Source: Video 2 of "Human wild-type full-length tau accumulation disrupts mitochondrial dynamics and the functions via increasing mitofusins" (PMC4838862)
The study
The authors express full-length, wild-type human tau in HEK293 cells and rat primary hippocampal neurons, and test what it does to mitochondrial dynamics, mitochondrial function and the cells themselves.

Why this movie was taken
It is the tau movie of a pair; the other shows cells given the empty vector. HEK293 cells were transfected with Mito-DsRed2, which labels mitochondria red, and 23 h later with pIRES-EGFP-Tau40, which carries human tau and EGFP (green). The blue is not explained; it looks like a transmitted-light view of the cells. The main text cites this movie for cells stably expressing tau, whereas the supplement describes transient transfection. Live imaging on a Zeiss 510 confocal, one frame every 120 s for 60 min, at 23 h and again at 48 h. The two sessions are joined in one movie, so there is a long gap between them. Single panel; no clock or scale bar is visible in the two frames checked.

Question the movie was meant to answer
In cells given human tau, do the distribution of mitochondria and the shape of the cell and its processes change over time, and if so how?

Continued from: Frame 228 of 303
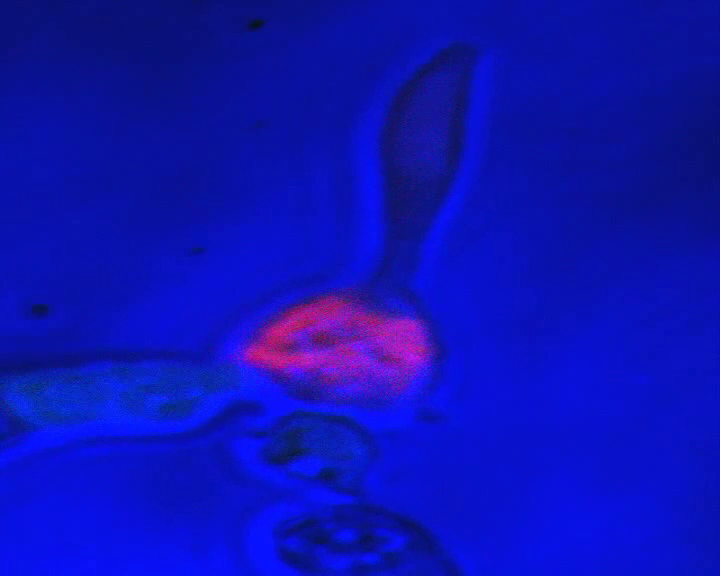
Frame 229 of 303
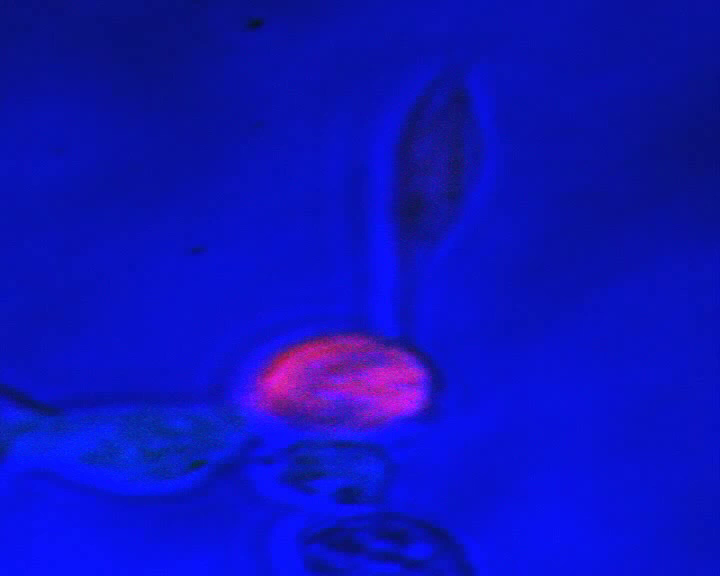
The cell has pulled its body further from its long process and rounded into an oval, most likely across another unrecorded gap. All the cells change position and shape at once while two specks on the dish stay put, so the cells really moved and the field did not.

The broad shaft has collapsed to a thread beside the body, leaving a distal spindle whose tip is slightly drawn back. Tension beading a membrane tube would explain this, and the thread probably hinders exchange between spindle and body. The EGFP-positive neighbour and the cells below have also moved broadly away from the tip, fitting mechanical coupling.

Mito-DsRed2 keeps its total brightness in a slightly smaller area and forms a rounded band on the neighbour's side opposite a second mass. Its edges fade more than before, as in a thicker, rounder cell, but the signal has not become more even. Crowding and rounding explain this as well as dynein transport does. Only a faint, even glow remains in the process. The cell's weak EGFP-channel haze is present in both body and spindle, so low tau expression stays likely but tau is unproven as the cause.

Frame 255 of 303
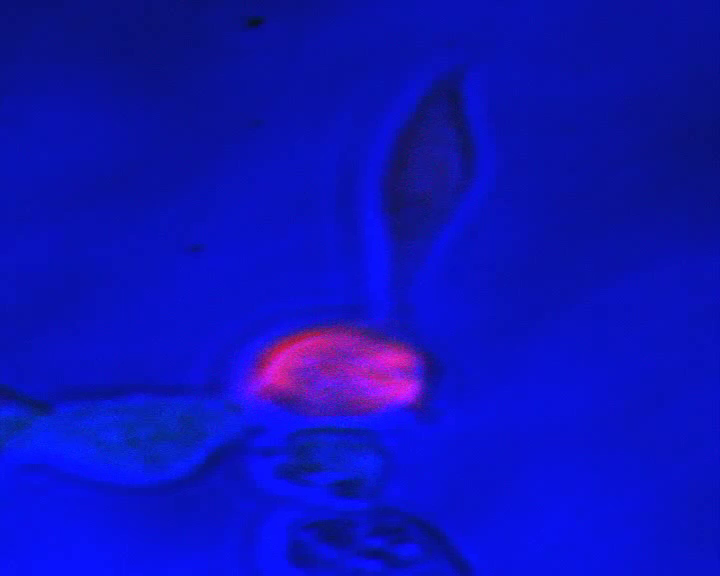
The cell is reopening the neck of its long process and letting cytoplasm drain toward the body. The distal spindle sharpens to a point at its anchored tip, and its base gradually stretches into a funnel that widens the thread. Tension relief may help, because the body and the cells below move slightly toward the tip while dish debris stays nearly put. The thread was therefore not a lasting seal.

Mitochondria still do not visibly enter the process, so a narrow neck alone no longer explains their absence well. Poor outward transport is plausible, whatever its cause. Within the body, the Mito-DsRed2 band facing the neighbour gradually thins into an arc along the edge, and the opposite patch splits into two lobes around a dimmer centre, probably the nucleus. Mitochondria thus surround the centre without packing tightly against it; a focus shift could contribute.

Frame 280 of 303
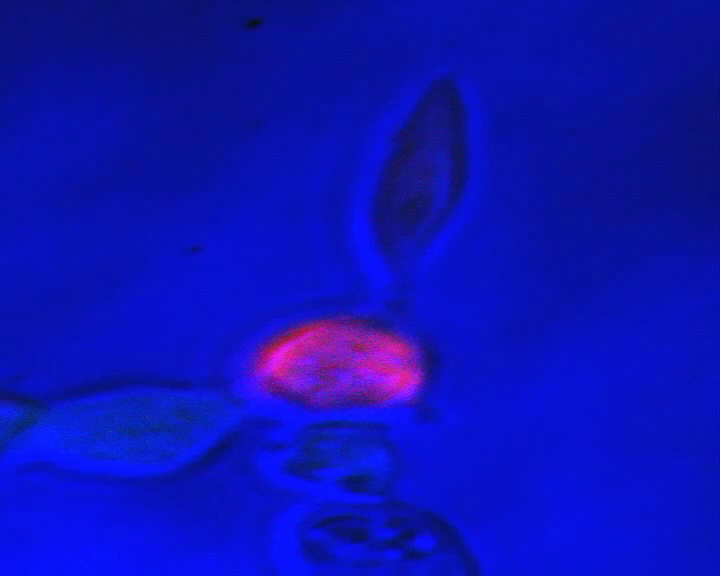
The cell is pinching off the neck it had just reopened, trapping cytoplasm in the distal part of the process again, so the drainage toward the body that I described did not last. The funnel narrows gradually from about the middle of the interval, leaving a rounder-based spindle and a small dark bead on the remaining thread. The body shifts slightly toward the process, so renewed stretching explains this poorly. Membrane tension beading a thinly supported tube, or local actomyosin contraction, fits better. The spindle's sharp tip blunts and draws back slightly while dish debris holds, so its attachment may be yielding a little.

Inside the spindle, a bright elongated slit opens alongside a dark clump early in the interval, is widest about midway and is shrinking by the end. It could be a fluid-filled vacuole or a fold in the swollen process; either would mean the isolated segment is being remodelled from within.

Mitochondria remain unseen in the process. In the body, the Mito-DsRed2 arc facing the neighbour persists, while the two opposite lobes lose their sharp separation and the centre becomes patchier. Regrouping or a focus shift could cause that; it is not tighter perinuclear packing. The EGFP-positive neighbour and the cells below shift modestly too. Tau remains unproven as the cause.

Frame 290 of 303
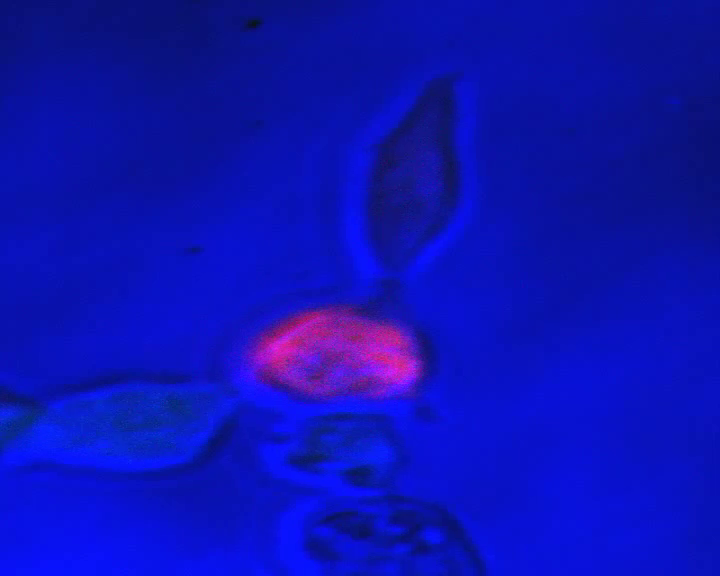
The cell is shortening the thread between its body and long process, drawing the two parts together while the pinch between them persists. The body moves slightly toward the process, followed by the small cell below, while dish debris barely shifts. The dark bead on the thread gives way to a small cone rooted on the body, probably because membrane tension eased and cytoplasm or the bead merged into the root.

The spindle's distal end slims to a fine, bent point as its base fills out, so cytoplasm is probably shifting toward the body but stopping at the pinch. The bright slit inside it closes, so it was a passing vacuole or fold rather than a lasting compartment. The fine point holds its place, perhaps as a retraction fibre, so the adhesion has not let go.

Mitochondria enter neither cone nor process: Mito-DsRed2 stops at the root, where its edge flattens beside the cone. In the body, the arc facing the neighbour softens and the signal becomes more even, by regrouping or defocus, without perinuclear packing.

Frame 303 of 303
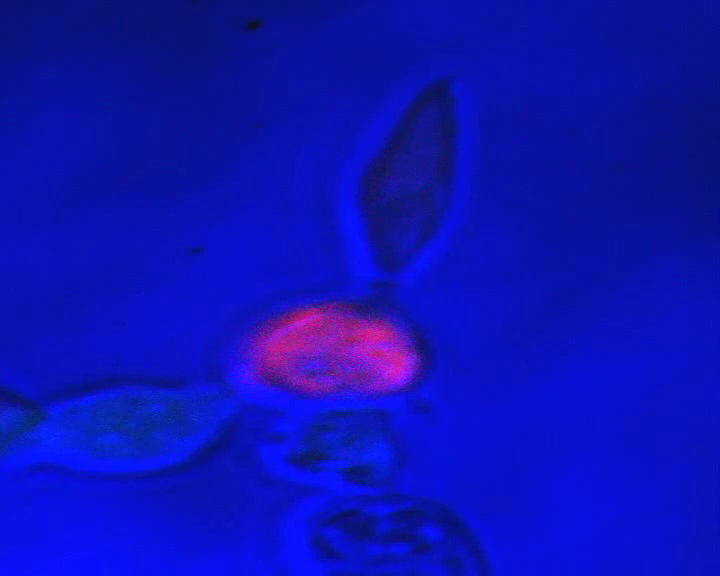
The cell keeps drawing its body and long process together, slowly, without reopening the pinch. The body edges up toward the spindle and then stops, while dish debris holds still, and the cone at its root broadens and flattens, probably as shortening relieves membrane tension. The spindle's flank bulges slightly toward the neighbour's side and its fine bent tip shortens, so cytoplasm is still shifting locally behind the pinch and the tip may be withdrawing a little.

Mitochondria stay out of both cone and process. In the body, Mito-DsRed2 evens out further, leaving a small dim patch low on the neighbour's side, which regrouping or defocus could explain.

Across the movie, the cell has rounded up and lost visible mitochondria from a process that once held them, while the process repeatedly pinched and refilled. Impaired outward transport fits, but mitochondria never packed tightly around the nucleus. The cell carries a weak EGFP-channel haze that follows cytoplasm rather than mitochondria, so it probably makes some tau, less than its brighter neighbour if EGFP is a fair guide. One cell cannot assign the change to tau; the empty-vector movie is the needed comparison.

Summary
The HEK293 cell distributes mitochondria by balancing outward kinesin and inward dynein transport along microtubules, with fusion and fission setting their connectivity, while adhesions and cortical tension set its shape. Times are frame numbers: about 99 distinct images, each held for about three frames, fall into three runs separated by breaks at 119 and 229, which does not match two 60-min sessions, so the session gap cannot be placed.

Early on (1–86), the cell stays spread, and Mito-DsRed2 marks mitochondria in both the body and the long process. From about 54 to 118 the process signal withdraws steadily from the tip and spreads bodyward, as the body domes. Across the break at 119 the process refills with cytoplasm, but mitochondria have nearly left its distal part; after a pause, the rest withdraw by 169, leaving a faint, even glow. The body then rounds (185–228) and is oval after 229. The process pinches, drains and refills against a long-lasting tip anchor, and a bright slit opens and closes inside its spindle (262–290); it ends joined by a short, narrow neck. Dynein transport, poor outward transport, cytoplasmic flow and crowding could all contribute.

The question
Partly. Both features change: mitochondria occupy the process at 1 and 114 but are not clearly visible there at 169, 228 or 303, and the tapering body (1) becomes an oval (303) with its process reduced to a spindle and a thin neck. Mitochondria become restricted to the body without packing tightly around the nucleus. The movie does not show that tau causes this. The cell has a weak EGFP-channel haze, a third or less of the neighbour's at first; it rises in the process at 119 as Mito-DsRed2 leaves, so it is probably EGFP rather than spill-over, but tau itself is not imaged. In the empty-vector movie one cell keeps both processes, with mitochondria along them. From its frame 157, however, that movie replays its own earlier images, so it offers no independent later session. Focus, bleaching, light stress and the breaks add uncertainty, and each movie follows one labelled cell.

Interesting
First, cytoplasm and mitochondria part company: the haze stays in the process and its neck reopens (148, 228, 255) without visible mitochondria returning. Outward transport or microtubule tracks may be failing there, rather than a narrow neck simply blocking entry; dense tau can impede kinesin-1 in vitro (PMC7305210). Moderately sure; image microtubules with photoactivated mitochondria, and recruit kinesin to mitochondria to attempt rescue.

Second, the process repeatedly swells and pinches (169, 228, 229, 280). Membrane tension may be beading a poorly supported tube, or actomyosin may constrict it locally; in fly axons, diameter falls when microtubules are disrupted and rises when actin or myosin II is (PMC5660205). The shape change is certain, the mechanism a guess; inhibit myosin II, measure membrane tension with a tether, and stabilise microtubules in separate cells.

Third, the brighter EGFP-positive neighbour, the likelier high tau expresser, elongates and stays spread by 228 while the dimmer cell rounds, and their contact edge shifts inward. If EGFP tracks tau, rounding does not simply follow tau level, and some could be mechanical pushing or pulling. Low confidence; sever the contact by laser, use traction microscopy, and compare isolated cells across measured tau levels.

